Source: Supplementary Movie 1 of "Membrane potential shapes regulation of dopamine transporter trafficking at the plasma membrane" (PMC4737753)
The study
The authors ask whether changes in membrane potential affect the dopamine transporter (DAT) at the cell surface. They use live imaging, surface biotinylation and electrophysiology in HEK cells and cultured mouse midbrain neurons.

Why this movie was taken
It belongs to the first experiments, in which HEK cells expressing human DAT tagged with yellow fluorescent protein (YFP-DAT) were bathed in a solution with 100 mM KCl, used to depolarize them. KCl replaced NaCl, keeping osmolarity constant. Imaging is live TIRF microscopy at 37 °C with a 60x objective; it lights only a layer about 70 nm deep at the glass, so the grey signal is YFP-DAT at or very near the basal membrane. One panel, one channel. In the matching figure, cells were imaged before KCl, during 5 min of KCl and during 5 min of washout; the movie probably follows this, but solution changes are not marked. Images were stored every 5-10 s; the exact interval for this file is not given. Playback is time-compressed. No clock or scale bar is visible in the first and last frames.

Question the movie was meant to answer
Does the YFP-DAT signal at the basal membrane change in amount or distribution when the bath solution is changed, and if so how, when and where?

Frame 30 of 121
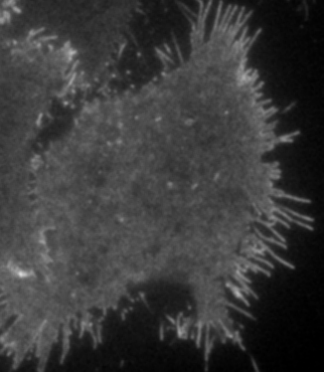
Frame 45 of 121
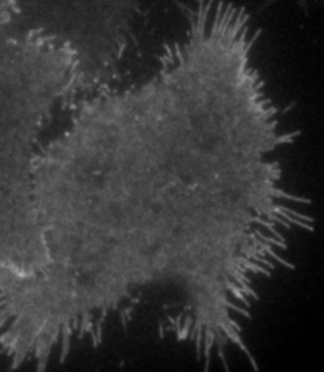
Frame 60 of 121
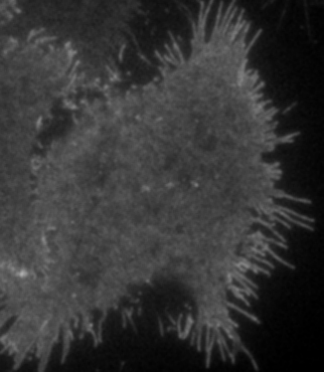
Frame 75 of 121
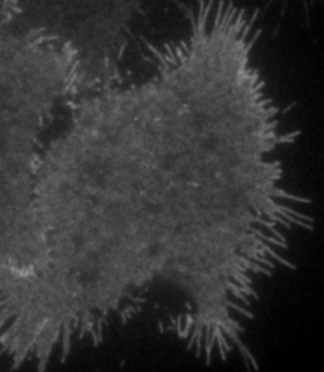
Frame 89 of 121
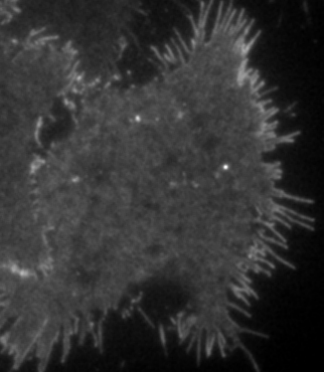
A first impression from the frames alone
Standing filopodia lose DAT signal without retracting, then partly regain it. Seen: filopodia stay in place at nearly constant apparent width while their signal falls to about 60% of the start, levels off, and rises to about 72% after frames 77-79. Fringes and contacts of two cells follow together. Inference: either DAT leaves curved membrane as its conformation shifts with voltage or ions, or the tubes thin as tension or volume rises. Bleaching cannot explain the rise. A reversible change in curvature sorting of a transporter on unmoved filopodia would be new to me if a membrane reference stayed constant.

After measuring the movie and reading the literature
Potassium reversibly dims transporter on finger-like cell protrusions
In one field with two measured cells, when the bath appears to be switched to high potassium, the fluorescent dopamine transporter fades by roughly 30-45% on thin membrane fingers that stay in place, while flat membrane beside them keeps most of its signal, and most fingers partly recover later.

What is not tested comes first. The movie has no inert membrane marker, so it cannot say whether the transporter (DAT) leaves filopodia or whether the filopodia come to hold less membrane. One prediction of voltage-driven sorting, a higher filopodia-to-soma ratio on hyperpolarisation, failed in Movie 3.

What is seen is one field, two cells and one presumed KCl episode. Four isolated filopodia of the main cell keep their place and apparent width while their signal falls from about frame 24 to 0.54-0.58 of the start by frames 70-81. After about frame 78 the raw signal rises clearly in three of four (by 0.10-0.15); the fourth does not. Their ratio to flat membrane goes 1.0, 0.62, 0.94, partly because the flat signal itself falls later. Of 21 automatically chosen ridges, 16 fall below 0.85 in ratio and 20 are later higher, but their raw median rises only from 0.70 to 0.74. The neighbour is clearer: its flat membrane stays at 1.01 while 11 of 12 fringe and contact regions drop to 0.24-0.73, and those 11 rise again in raw signal. An apparently detached piece falls without recovery. Break points 55 frames apart would be about 275 s at 5 s per frame, near the stated 5 min of KCl; this is inference.

Total signal stays on or slightly above a bleach fit. The dimming therefore looks like redistribution or shape change, without ruling out the authors' biochemical evidence for endocytosis. Stills of other cells lean towards a DAT-specific effect: GPR40-YFP filopodia stay visible in KCl, and KN93 or CaMKII(K42R) cells keep DAT on filopodia. Other stills do not help: with BIM, filopodia and flat membrane both look dimmer at 300 s. In Movie 2, processes beside the soma fall to 0.47 against 0.72 for flat soma, but thin branches fall no more than flat. I put sorting at about 40% and tube thinning or fold flattening at 35%.

The source paper reports loss at 'basal surface and edges' with return, and counts puncta; no filopodia measurement was found. The nearest result is PMC5511133, where amphetamine lowers the filopodia-to-flat ratio of DAT in HEK cells and outward-facing DAT favours filopodia. What is left is a KCl-linked, partly reversible case on the same standing filopodia: a new case of a known kind. The deciding test is a two-colour ratio of DAT to an inert membrane marker on single filopodia, under voltage clamp at constant ions.

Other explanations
1. Tube thinning and flattening of membrane folds by tension or swelling, about 35%. FOR: every folded structure fades together in two cells; optical width cannot exclude it; isosmotic KCl can swell cells (established knowledge); raised external K+ raises chloride in modified HEK cells. AGAINST: footprint not larger in the dim phase (38.4k, 37.5k, then 39.2k px), though height was not measured; GPR40 filopodia and puncta persist in KCl.
2. Filopodia lifting from the evanescent field, about 10%. FOR: TIRF only; flat membrane slightly above bleach. AGAINST: tips fixed, dimming along full length, interior tubules and two cells in step.
3. Endocytosis (the authors' general reading) as main cause here, about 10%. FOR: their biotinylation and endosome data. AGAINST: no net loss against bleach fit, neighbour flat 1.01. Coexistence is not excluded.
4. YFP quenching by chloride or acid, under 5%: should dim flat membrane too; RFP-DAT puncta respond likewise (Fig. 1d).
5. Bleaching or focus as sole cause: rejected; raw signal rises in A-C and in 11/12 neighbour regions, width constant. Bleaching does explain incomplete raw recovery and perhaps G.

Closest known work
Nearest: PMC5511133 (opened). Same: YFP-HA-DAT, HEK cells, filopodia/flat-membrane ratio, lowered by a treatment (amphetamine, 30 min), with redistribution to flat membrane proposed. Different: drug rather than KCl; fixed end point. Left as new: a KCl-linked fall followed over time on the same standing filopodia, with partial return.
PMC9719557 (opened by passages): curvature sorting of Piezo1 with a GPI marker, the control missing here; hypotonic shock alone did not significantly change it. Different protein and stimulus.
PMC8192120 (opened by passages): DAT uptake is voltage-dependent; no localisation.
PMC6875656 (opened by passages): external K+ raises chloride in modified HEK cells; bears on rivals only.
PMC4737753 is the source. Searches gave no other report of KCl-driven reversible DAT loss from filopodia; openly licensed papers, titles and abstracts only.

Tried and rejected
Focus, drift, saturation, repeated frames. Bleaching as sole cause. Footprint spreading as a sign of swelling: no increase in the dim phase. Poor fits F, H, K and crowded fringe left out of A-D. My earlier statement that all four isolated filopodia turn up was wrong: D does not. Hyperpolarisation prediction failed in Movie 3. Selective loss from thin branches in Movie 2 not found, except processes beside the soma. The first reader's '60% then 72%' fits some isolated filopodia; the wider main-cell sample rises only from 0.70 to 0.74 raw.

